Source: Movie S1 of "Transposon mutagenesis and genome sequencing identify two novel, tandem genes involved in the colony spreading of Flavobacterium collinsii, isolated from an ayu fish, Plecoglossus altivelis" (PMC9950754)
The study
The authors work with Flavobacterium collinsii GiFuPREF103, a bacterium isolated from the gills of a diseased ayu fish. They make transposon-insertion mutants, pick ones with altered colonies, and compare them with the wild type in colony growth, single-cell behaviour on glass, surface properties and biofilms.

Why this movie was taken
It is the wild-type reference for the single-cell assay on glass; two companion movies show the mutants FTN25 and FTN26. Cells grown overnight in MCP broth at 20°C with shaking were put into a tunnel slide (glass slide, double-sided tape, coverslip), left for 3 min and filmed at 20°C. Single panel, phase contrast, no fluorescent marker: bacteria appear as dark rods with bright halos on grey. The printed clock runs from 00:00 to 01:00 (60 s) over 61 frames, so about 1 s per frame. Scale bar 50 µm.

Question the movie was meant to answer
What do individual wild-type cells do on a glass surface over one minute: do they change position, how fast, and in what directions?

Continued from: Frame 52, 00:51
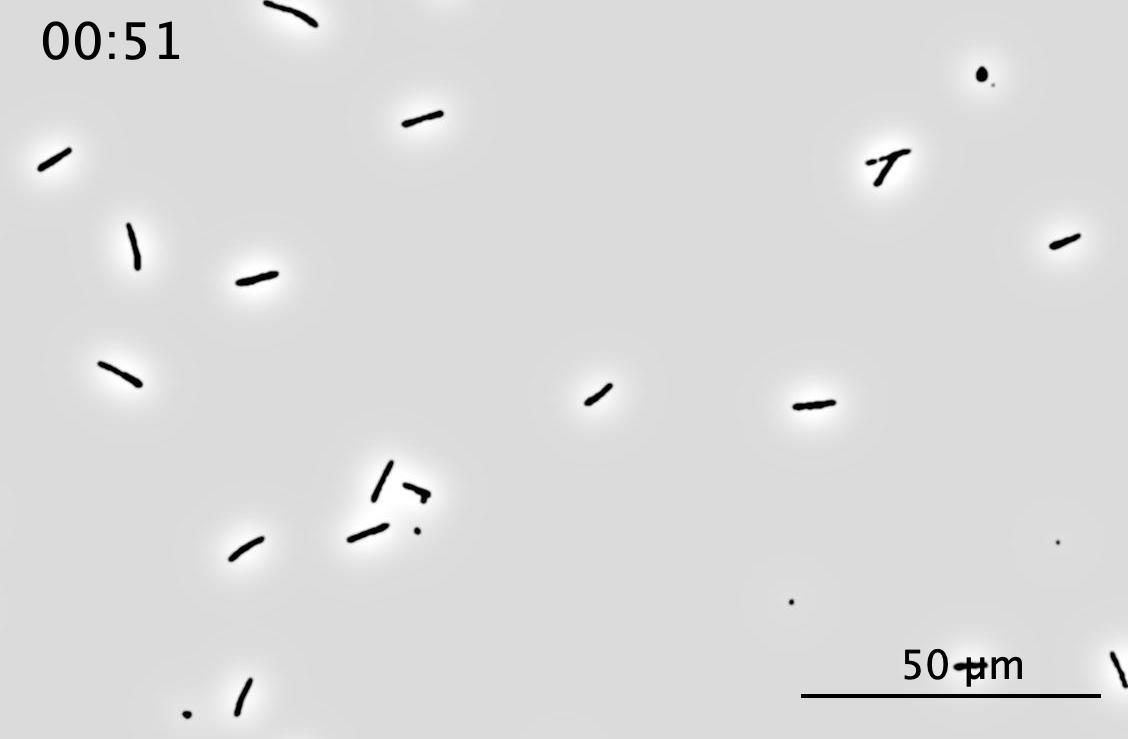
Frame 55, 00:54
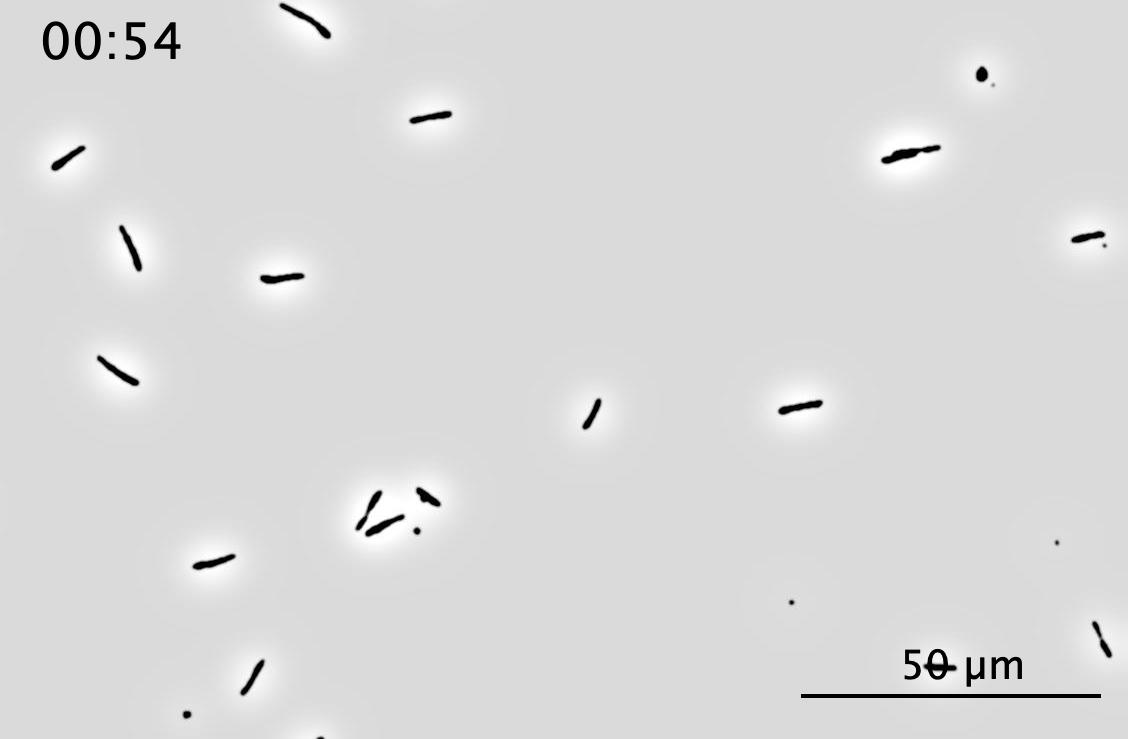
The upper-right collision ends in alignment. The longer rod glides on at about 2, then 1.4 µm/s, while the shorter cell's rear swings about 4 µm sideways, closing their angle from roughly 30° to nearly parallel. As in the cluster earlier, the passing flank probably levers the blocked cell round, though its own adhesins could help. The stall therefore became rotation.

Contact costs little beside the two dots. The upper rod slides past the lower rod's rear at about 1.9, easing to 1.3 µm/s. The lower rod nearly stops for one second as the upper one nears, then recovers to about 1.3 µm/s, so a brief hindrance is possible. The short cell slides about 2 µm across the upper dot, which stays put, then stalls.

The short far-right rod leaves its pivot at about 1.3 µm/s. The isolated upright rod at left slides about 1 µm and returns, another reversal without contact.

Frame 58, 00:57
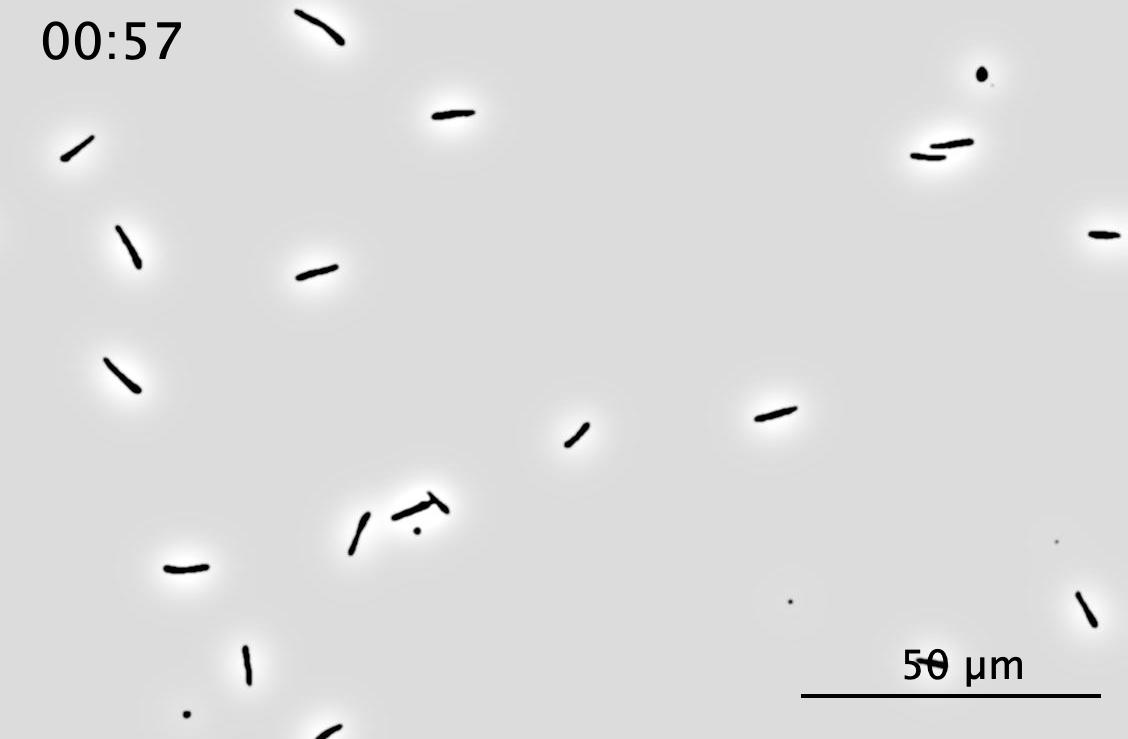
The shorter upper-right rod turns its stall into travel. After being swung into line, it glides beside the longer rod at about 1.6 to 1.7 µm/s, while the longer one slows from about 2.2 to 1.5 µm/s. Their outlines separate into two bodies, supporting overlapping halos over breakage. The shorter cell has probably regained net thrust, though some towing by its neighbour is possible.

Beside the two dots, the lower rod holds about 1.9 µm/s until its tip meets the short cell's flank at 00:57. The short cell starts moving along its own axis by 00:56, just before visible contact, so a push is not needed to explain it, but an unseen surface link could be. The rod's tip now covers the upper dot.

Among isolated cells, the lower-left upright rod turns about 40° left at 0.7 µm/s, while the short central rod turns nearly 20° right at 1.4 µm/s, again showing no shared bias. The upright rod at left shifts about 1 µm and partly returns.

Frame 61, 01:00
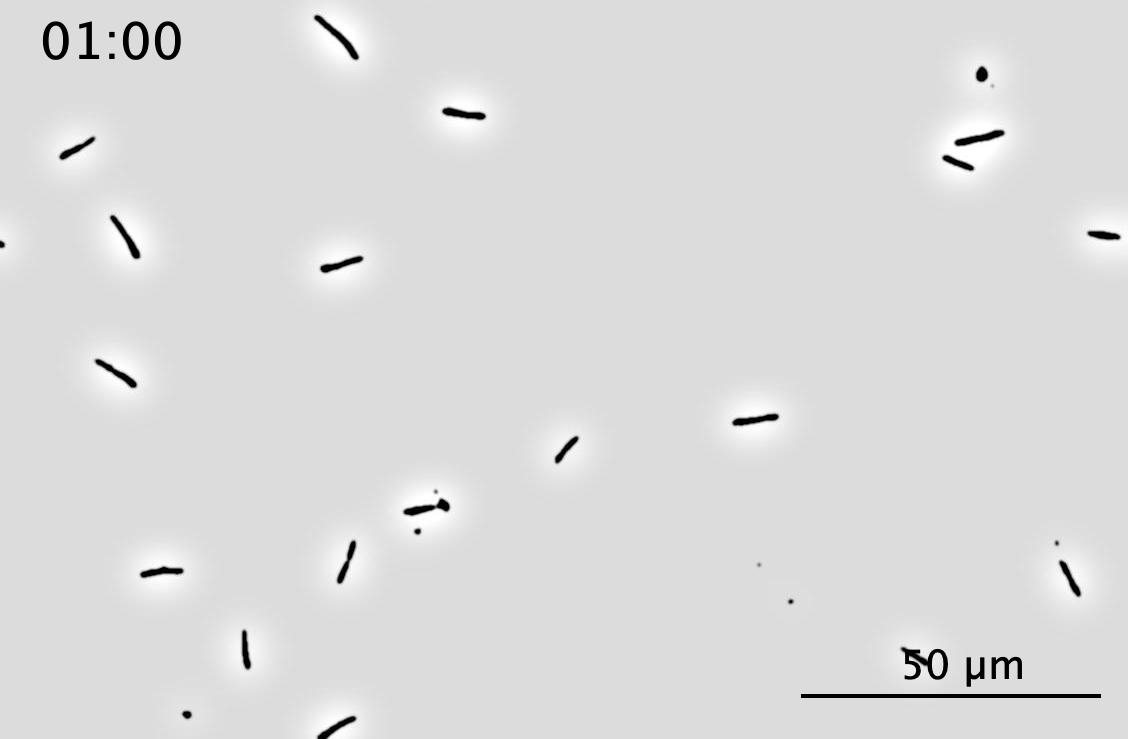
At the end of the minute the cells still glide strongly, and the upper-right pair parts without sticking. The shorter rod keeps 1.4 to 1.9 µm/s as a gap opens and it turns about 20° to its right, away from its neighbour. That favours its own thrust over towing.

Beside the two dots, the lower rod slows from about 1.4 µm/s almost to zero against the short cell while turning about 15°. The short cell's visible length roughly halves, probably through overlap or tilting off the glass. The departing upper rod slows from about 2.3 to 1.3 µm/s; its waist appears within one second, too fast for division.

Isolated cells shuttle about 1 µm at upper left, while the lower-right rod runs at 2 µm/s. Overall, these wild-type cells adhere yet keep moving, typically at 1 to 2 µm/s in individually set directions. Stalls, pivots and reversals are mostly temporary, which fits changing adhesin grip, though the machinery remains unseen.

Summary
These *F. collinsii* cells adhere to glass and propel themselves along it by gliding. By 00:04 most well-visible rods are moving roughly along their long axes, typically at 1 to 2 µm/s, in individually set directions. In *F. johnsoniae*, proton-powered GldL–GldM motors drive SprB adhesins along a track on the cell surface (PMC8986121), and similar machinery probably acts here, unseen.

Motion is stop-and-go. Cells reverse (00:05, 00:11, 00:16, 00:20, 00:42), stall and restart, or pivot about one pole (00:41, 00:51), often with no neighbour near. Passing changes in adhesin grip, or switches in motor direction, could explain this better than motor failure. Turns go both ways, with no shared bias detectable in about 18 cells.

Collisions rotate cells and sometimes stall them. Cells come into line beside the two dots (00:29, 00:36) and in the upper-right pair (00:54). The cluster has come apart by 00:41, with its third rod backing out, and the upper-right pair is parting at 01:00. One rod is still nearly stalled against the short cell at the end.

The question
Wild-type cells do change position. The median speed is about 1.2 µm/s; over half of all one-second steps fall between 1 and 2 µm/s, with stalls near zero and single-second peaks around 2.5 µm/s. The uppermost central rod covers about 76 µm between 00:17 and 01:00, averaging nearly 1.8 µm/s. Directions differ from cell to cell, paths curve either way, and about half the tracked cells reverse at least once. Fixed dots and opposing neighbours (00:04, 00:14) argue against flow or drift.

The movie answers the question clearly for this field; 00:00, 00:17, 00:32, 00:45 and 01:00 show the displacements. It answers only partly for the strain: about 20 cells, one minute, no motor evidence. The FTN25 and FTN26 companion movies, measured the same way, still show gliding but at median speeds near 0.5 to 0.6 µm/s; one movie each cannot settle the difference.

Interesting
1. Runners and shuttlers. The upper-left rod reverses about ten times and ends only about 5 µm from its start after a path of nearly 50 µm, while the uppermost central rod never reverses. Cells may differ in how often adhesins or motors change the winning direction; in *F. johnsoniae* a track-associated protein can set motor direction (PMC12239597). The contrast is clear; its persistence is uncertain. Track many cells for ten minutes and test whether reversal rates stay cell-specific.

2. Pivoting about one pole. At 00:41 and 00:51 isolated cells swing around an almost fixed end, then leave on new headings. Polar adhesion could provide a way to reorient. The pivots are clear, the cause a guess. Label the SprB-like adhesin, if present, and image contacts by TIRF.

3. Alignment without lasting sticking. Colliding cells often become parallel, and most separate, which might help groups spread. I am moderately confident, from few encounters. Measure angles and contact times at rising density, and compare colliding non-gliding cells pushed by flow to separate mechanics from adhesin activity.

